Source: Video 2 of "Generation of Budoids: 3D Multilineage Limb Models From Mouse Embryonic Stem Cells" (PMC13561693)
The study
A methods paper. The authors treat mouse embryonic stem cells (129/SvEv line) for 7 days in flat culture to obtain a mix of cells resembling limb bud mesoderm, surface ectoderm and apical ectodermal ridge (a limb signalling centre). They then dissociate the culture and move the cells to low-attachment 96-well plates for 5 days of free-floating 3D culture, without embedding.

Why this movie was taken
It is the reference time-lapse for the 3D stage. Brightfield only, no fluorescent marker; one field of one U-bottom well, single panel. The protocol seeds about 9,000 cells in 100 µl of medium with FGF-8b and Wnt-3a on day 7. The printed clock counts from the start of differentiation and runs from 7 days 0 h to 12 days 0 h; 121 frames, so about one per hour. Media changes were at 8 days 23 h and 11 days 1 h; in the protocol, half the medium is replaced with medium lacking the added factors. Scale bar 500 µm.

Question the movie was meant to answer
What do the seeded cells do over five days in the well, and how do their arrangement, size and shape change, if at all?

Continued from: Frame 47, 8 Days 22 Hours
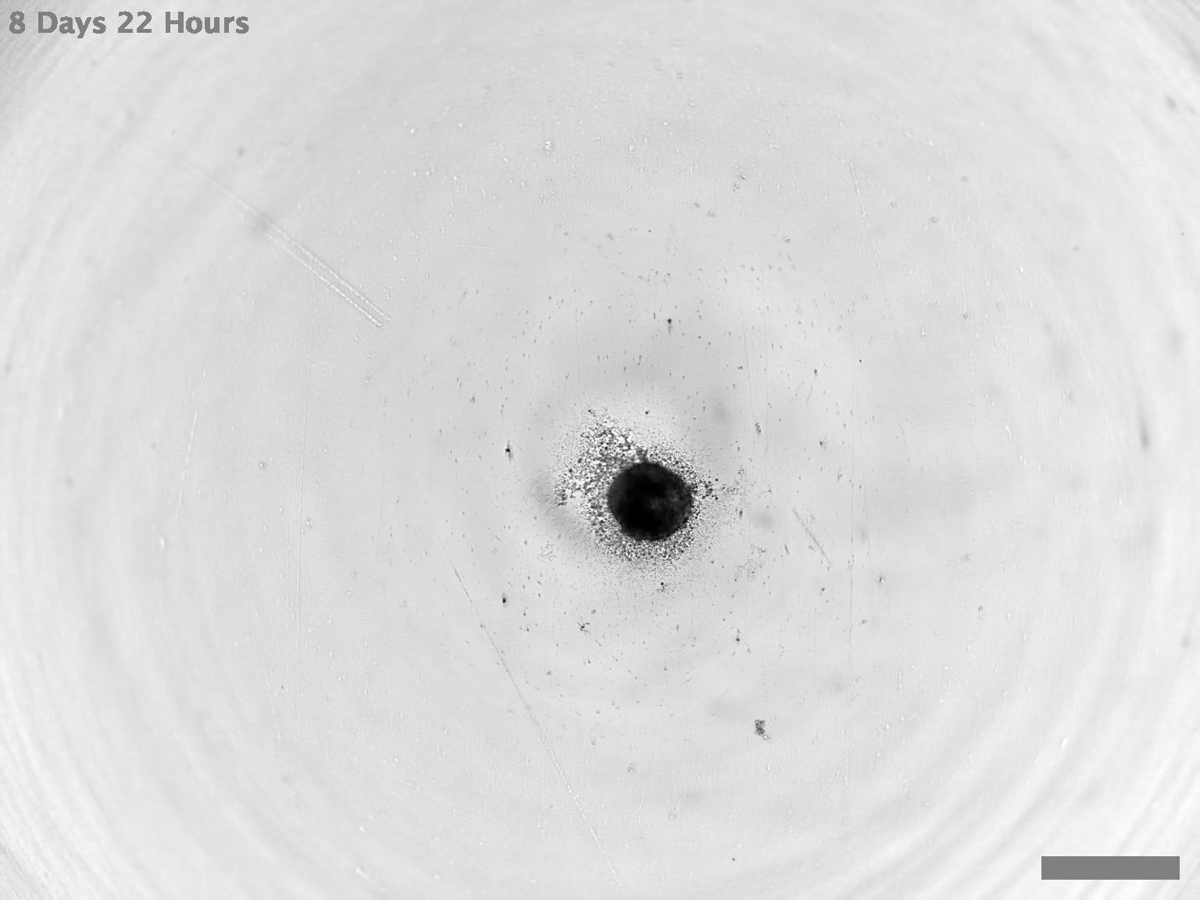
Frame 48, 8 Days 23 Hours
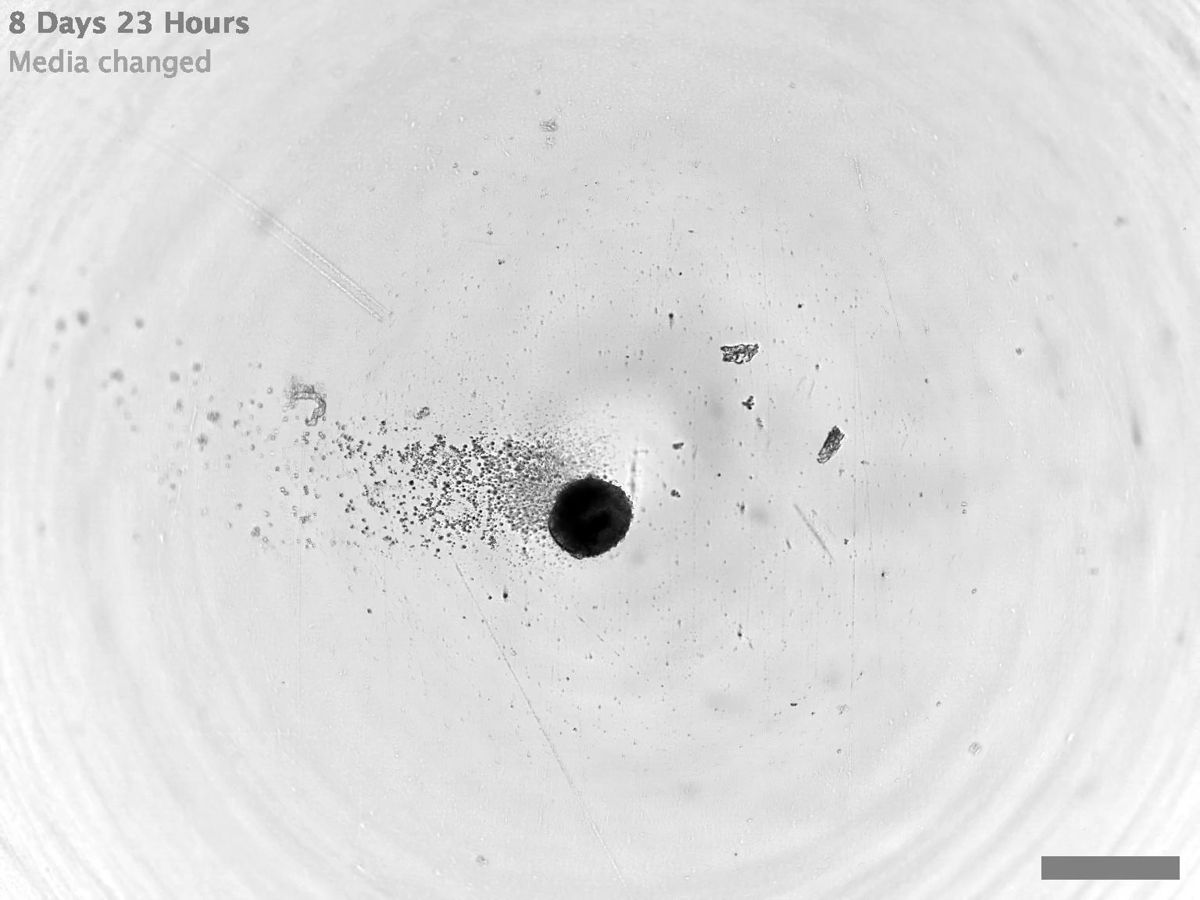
The medium change has acted as a mechanical test: the core holds together as a tissue, whereas its halo does not. Flow from pipetting has probably moved the core about 0.2 mm and swept the loose cells into a one-sided plume more than 1 mm long; crawling could not do this within an hour. The core stays round and about 0.30 mm wide, so its recently gained cells are firmly held, which favours incorporation over cells merely hidden beneath it.

The plume separates into single round bodies and small clusters, many the size of whole cells, so the remaining halo is weakly bound but not just fine debris. Whether these cells are alive is unknown. Ragged pieces roughly 0.1 mm long have appeared farther out and could be dislodged cell sheets or debris.

Replacing half the medium should roughly halve the remaining FGF-8b and Wnt-3a, probably starting to relax their restraint on differentiation, but no response is visible yet.

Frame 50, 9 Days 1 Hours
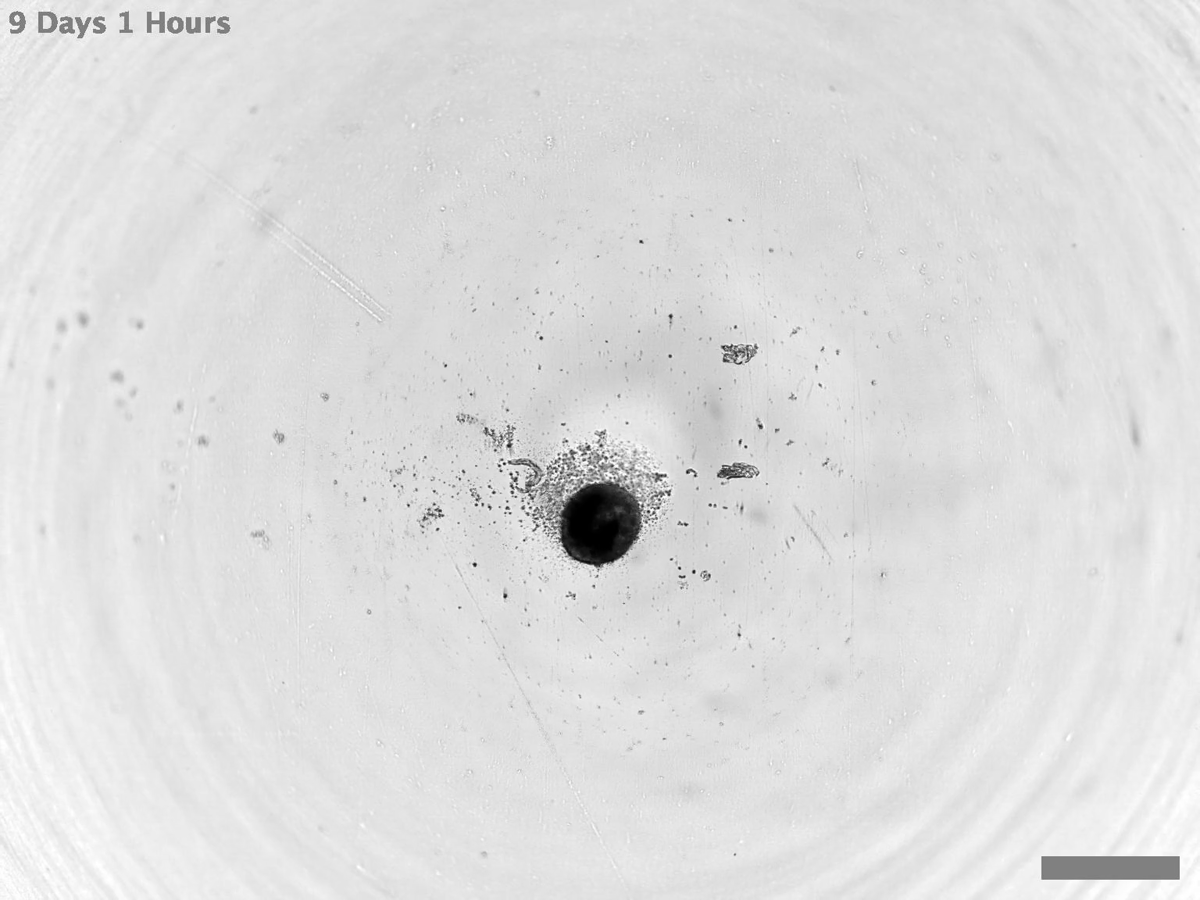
The loose cells are regrouping around the core passively, while the core itself stays compact. Most of the plume, more than 1 mm long, has drawn back into a halo about 0.55 mm across, largely within the first hour. Cells without a substrate to crawl on could not cover that distance, so they are probably settling and sliding down the curved floor after the pipetting flow. A hook-shaped strand travels about 0.7 mm in the second hour, also far too fast for migration.

This shows that a halo can form without active recruitment, so closeness to the core is weak evidence of adhesion. The earlier uptake of clumps still rests on their disappearance and the core's widening.

The core remains about 0.29-0.30 mm wide, with no measurable uptake of the returning cells. Contact with them may now resume. Lower FGF-8b and Wnt-3a could already be altering transcription, but brightfield shows no tissue response after two hours.

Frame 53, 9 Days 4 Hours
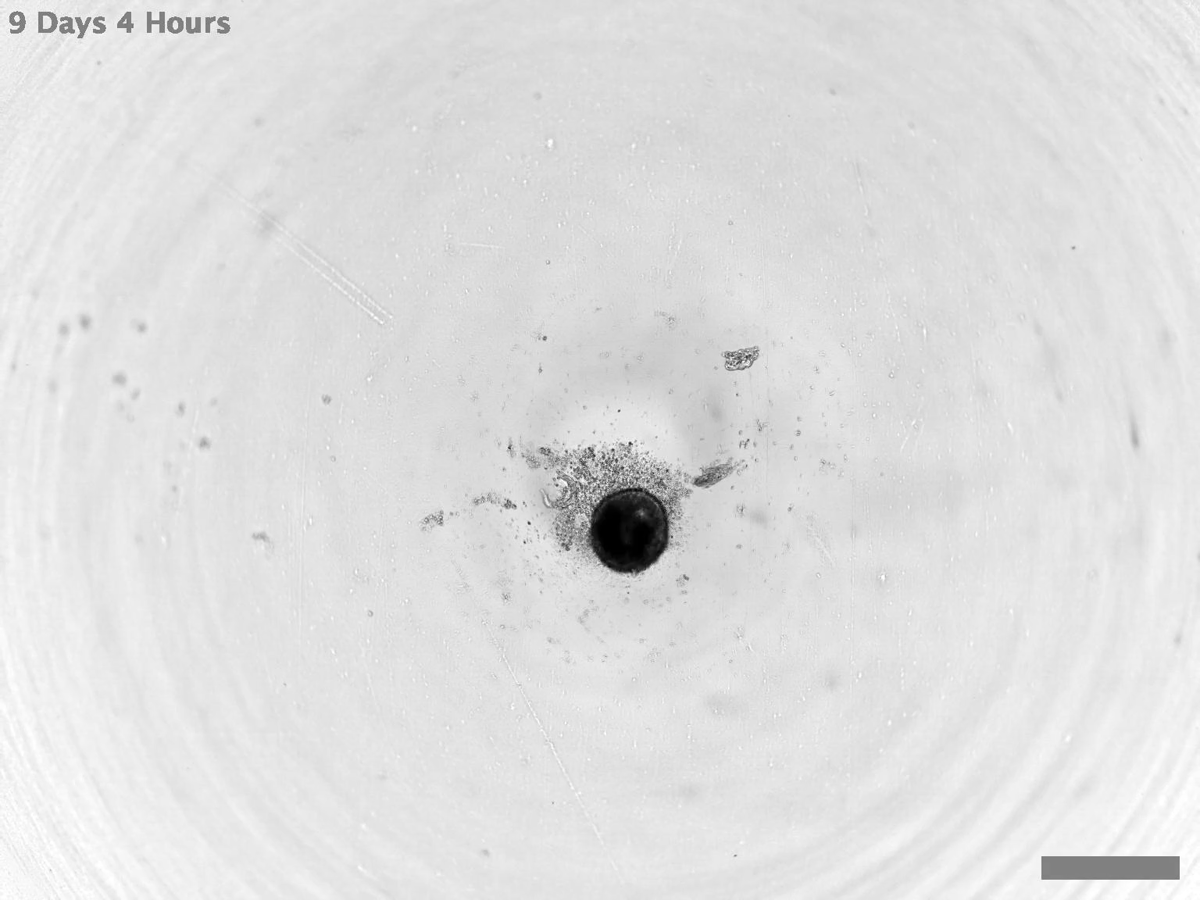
The loose cells and fragments continue to collect around the core passively, while the core grows slowly if at all faster than before. Small clumps on one flank move in by up to about 0.25 mm, the hook-shaped strand becomes embedded in the halo, and a ragged piece on the opposite side turns and reaches the halo's edge. Convergence from both sides fits sliding down the curved floor. Another ragged piece farther out barely moves, so it is probably snagged on the floor.

The core shifts by about 0.1 mm over three hours, perhaps also settling back after pipetting, so its movement need not mean it is pulling on its neighbours. It is about 0.29 × 0.31 mm, and its projected area creeps up by 4-5%, of which the last part coincides with a focus change. That is close to the slow pace of the previous day, so halo contact has brought no sudden uptake. Its smooth, nearly circular margin indicates that cell cohesion still dominates its shape. Outlying cells look fainter in the last hour mainly because focus changed, so this is not evidence that they were cleared.

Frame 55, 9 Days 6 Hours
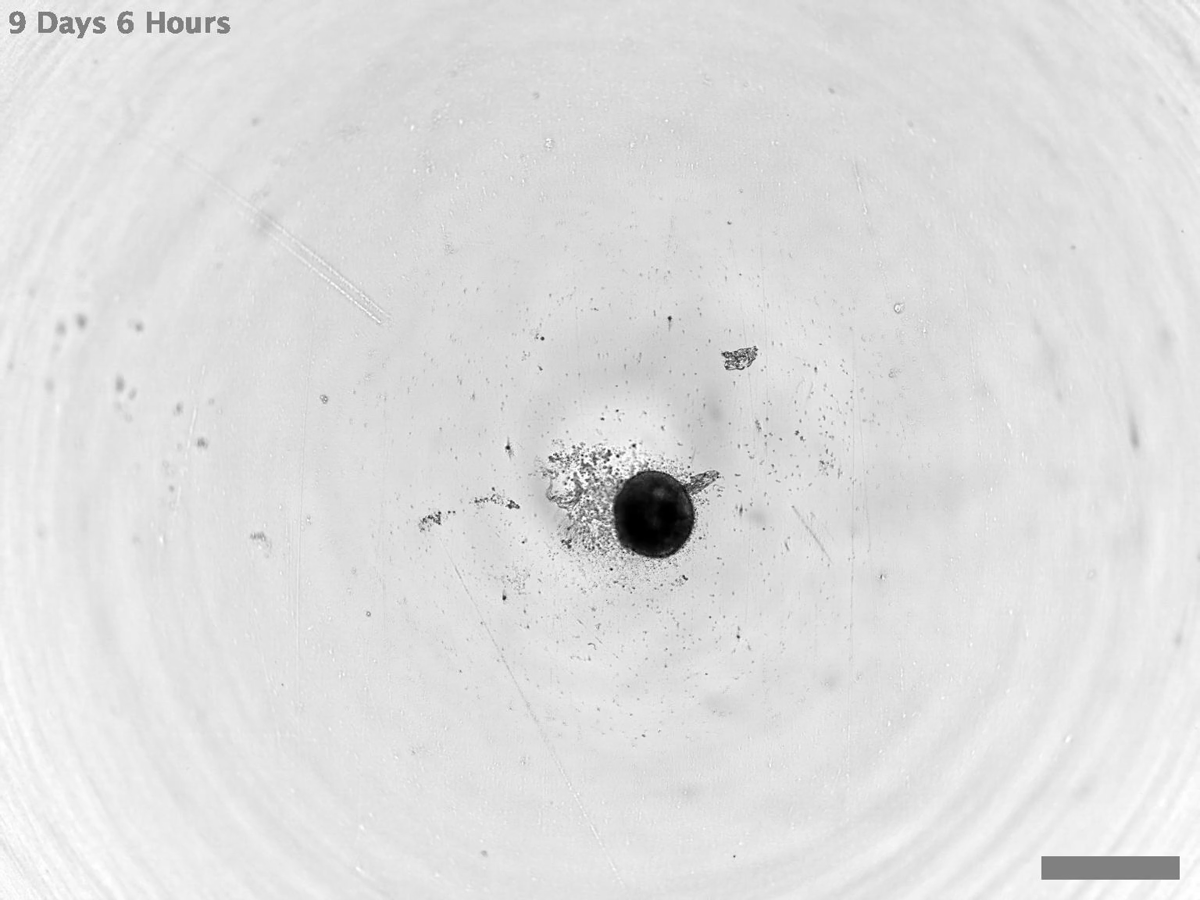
The core has come into contact with a ragged cell fragment while moving away from most of its halo. The core travels about 0.1 mm over the two hours, and the fragment moves toward it, their edges meeting or overlapping only in the second hour. Adhesive contact could now form, with cadherins and cortical tension drawing the piece in. But the fragment still projects as a distinct spike, so capture has not been shown. Both may simply be sliding or rolling down the curved floor, though mutual pulling through thin, unseen cell contacts is possible.

The hook-shaped strand and much of the halo stay behind, leaving the loose cells piled on the opposite flank, so they are neither towing the core nor firmly bound to it. Cells missing from its leading side could be hidden beneath it rather than absorbed. The core measures about 0.30 × 0.32 mm. Its gain in these two hours is only about 3%, but compared with the equally sharp view at 9 d 1 h its area is up by about 8%, so slow, steady growth is under way after the first medium change. Sharper outlying specks do not indicate fresh shedding.

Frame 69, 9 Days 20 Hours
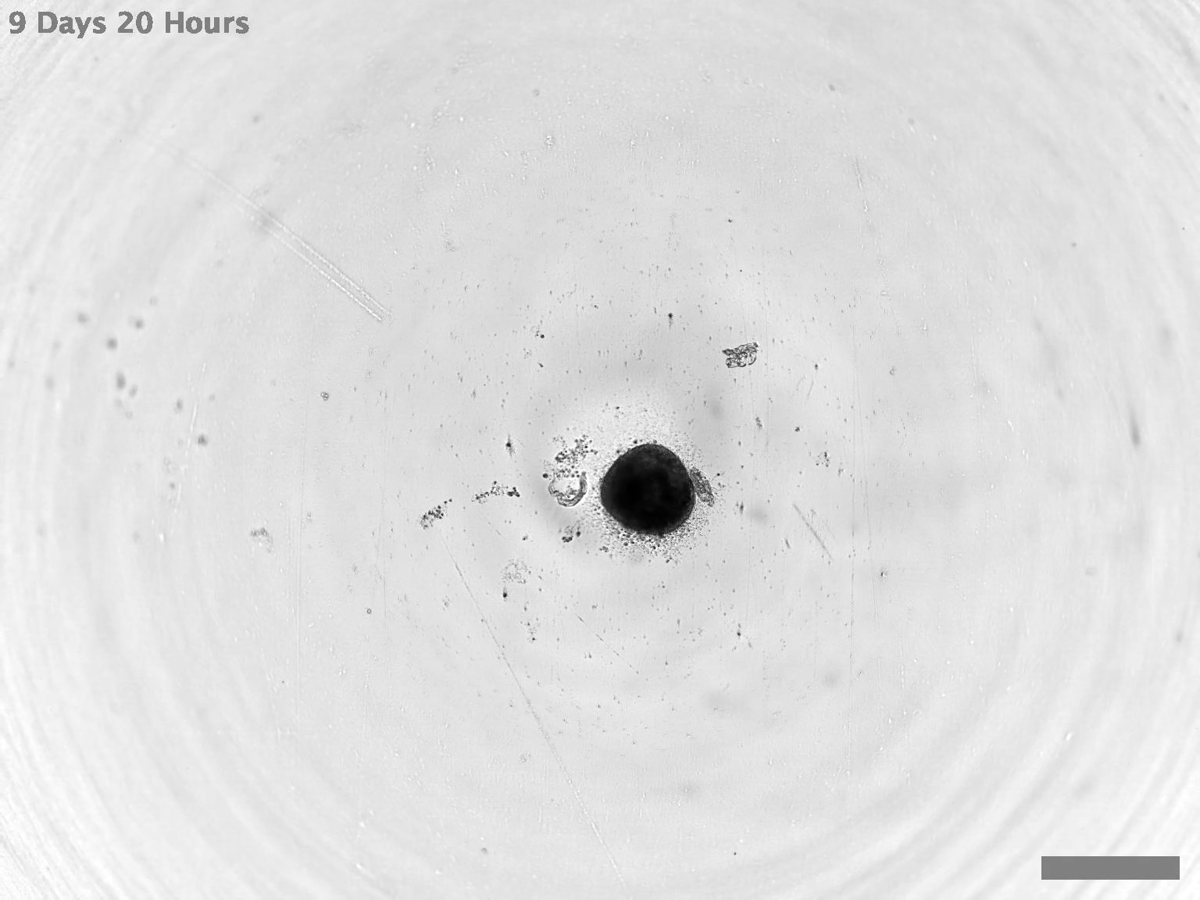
The core is growing as a tissue, probably by both cell division and uptake. It widens gradually from about 0.32 × 0.30 mm to 0.34 × 0.32 mm, gaining about 16% in area. The pace is a little under 1% per hour until 9 d 13 h, then about 1.4% per hour. Growth spread over 14 hours, before and after the one clearance event, favours a contribution from division, though flattening could also enlarge the projected area.

The flanking halo draws toward the core and largely vanishes between 9 d 13 h and 9 d 15 h, while the hook-shaped strand stays put. The core itself hardly shifts, so the cells came to it. Such selectivity suggests that some cells were adherent enough to be captured; the strand is probably non-adhesive or snagged. The quicker growth from that time fits some uptake.

The ragged fragment gives a caution: it folds against the core by 9 d 11 h, then re-emerges lying along its margin, so it was tucked away rather than absorbed. Some halo cells may likewise lie underneath.

The outline now has flatter sides and blunt corners. This may reflect uneven growth or incompletely rounded additions, but a turned core could also look this way, so it is not yet evidence of patterning.

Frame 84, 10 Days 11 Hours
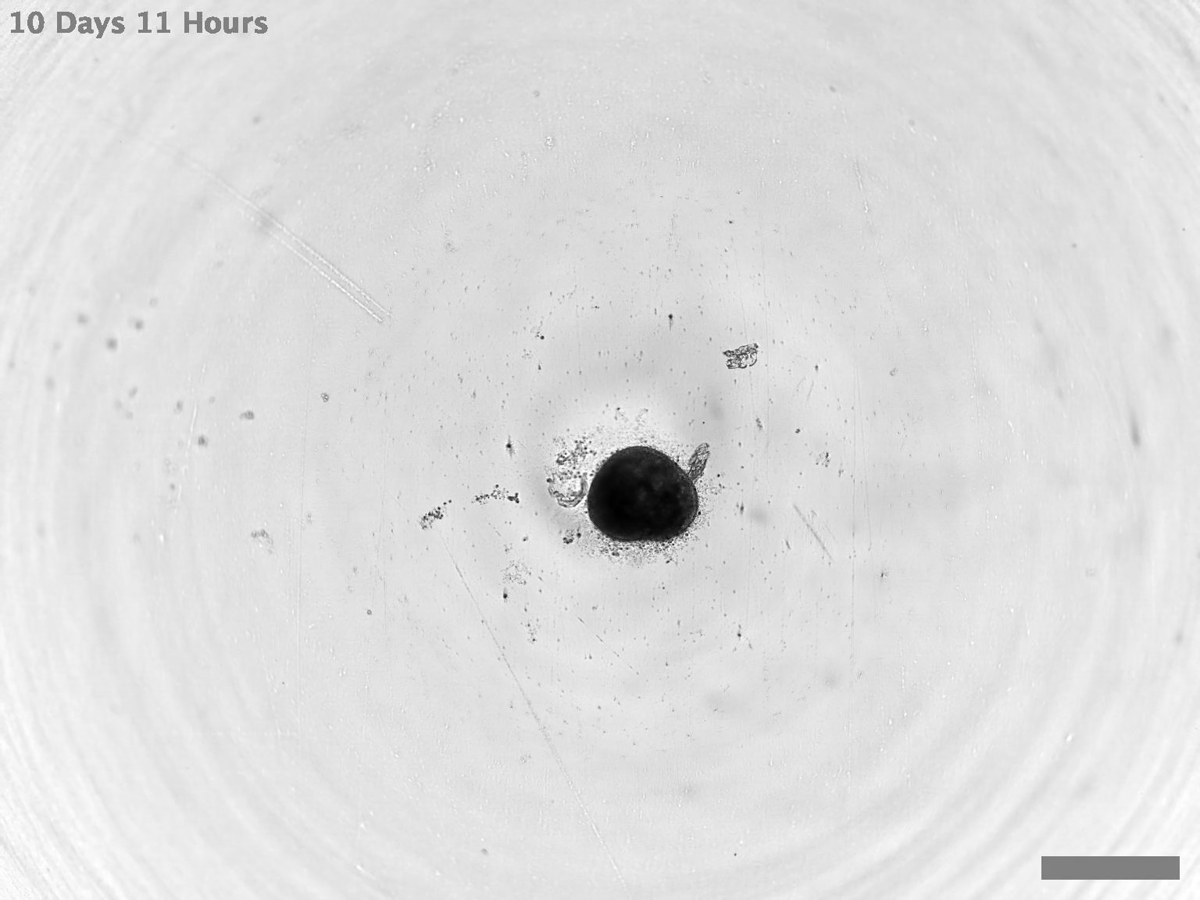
The core keeps growing and is now losing its roundness, probably because its cells are dividing or differentiating unevenly or its tissue has become stiffer. It widens steadily from about 0.34 to 0.40 mm along one axis but only from 0.32 to 0.35 mm across it, gaining roughly a quarter in area, a little faster than before. Much of the nearby halo remains and no large clump is swallowed, which favours division over uptake, although cells hidden underneath, or a sagging, flattening core, could contribute.

The blunt corners noted earlier have become a dome with one flattened side. On day 8 the tissue smoothed its bumps within hours; now the asymmetry builds, so surface tension no longer erases it. In other budoids, most aggregates given FGF-8b and Wnt-3a broke symmetry and elongated, through mesoderm turning into cartilage cells at one pole; blocking BMP signalling impaired this (PMC12662206). The same may be starting here, with new matrix stiffening the tissue, but a turned core remains possible and no cell type is visible.

The ragged fragment swings through roughly a right angle while one end stays at the margin, suggesting a tether without incorporation.

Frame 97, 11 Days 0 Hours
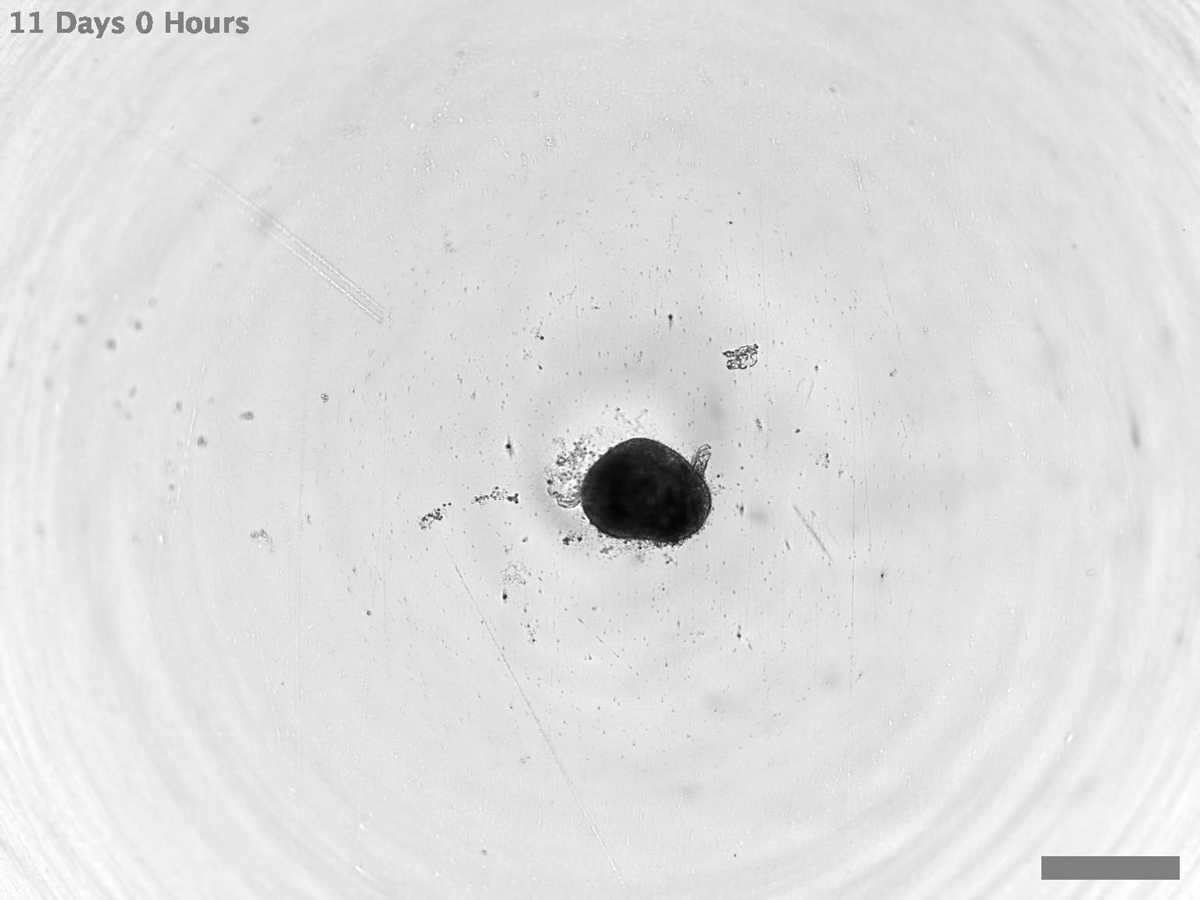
The core keeps growing steadily and in a polarised way, most simply by cell division, with swelling from newly secreted matrix a possible contributor. It widens from about 0.40 to 0.46 mm along its long axis and from 0.35 to 0.38 mm across it, adding roughly a quarter in area without a sudden jump. If its unseen height grew in proportion, volume would double in about a day, a plausible rate for dividing cells.

The domed side and flatter side keep their orientation, while one end of the flatter side develops a blunt bulge. Persistence over 13 hours makes turning a weaker explanation, although tilting remains possible. Uneven division, stiffness or matrix production could cause this; whether cartilage is forming is unknown.

Halo cells thin out beside the flatter side, but the expanding core may simply cover them, as it partly does the ragged fragment. The second medium change is still an hour away, so it did not trigger this.

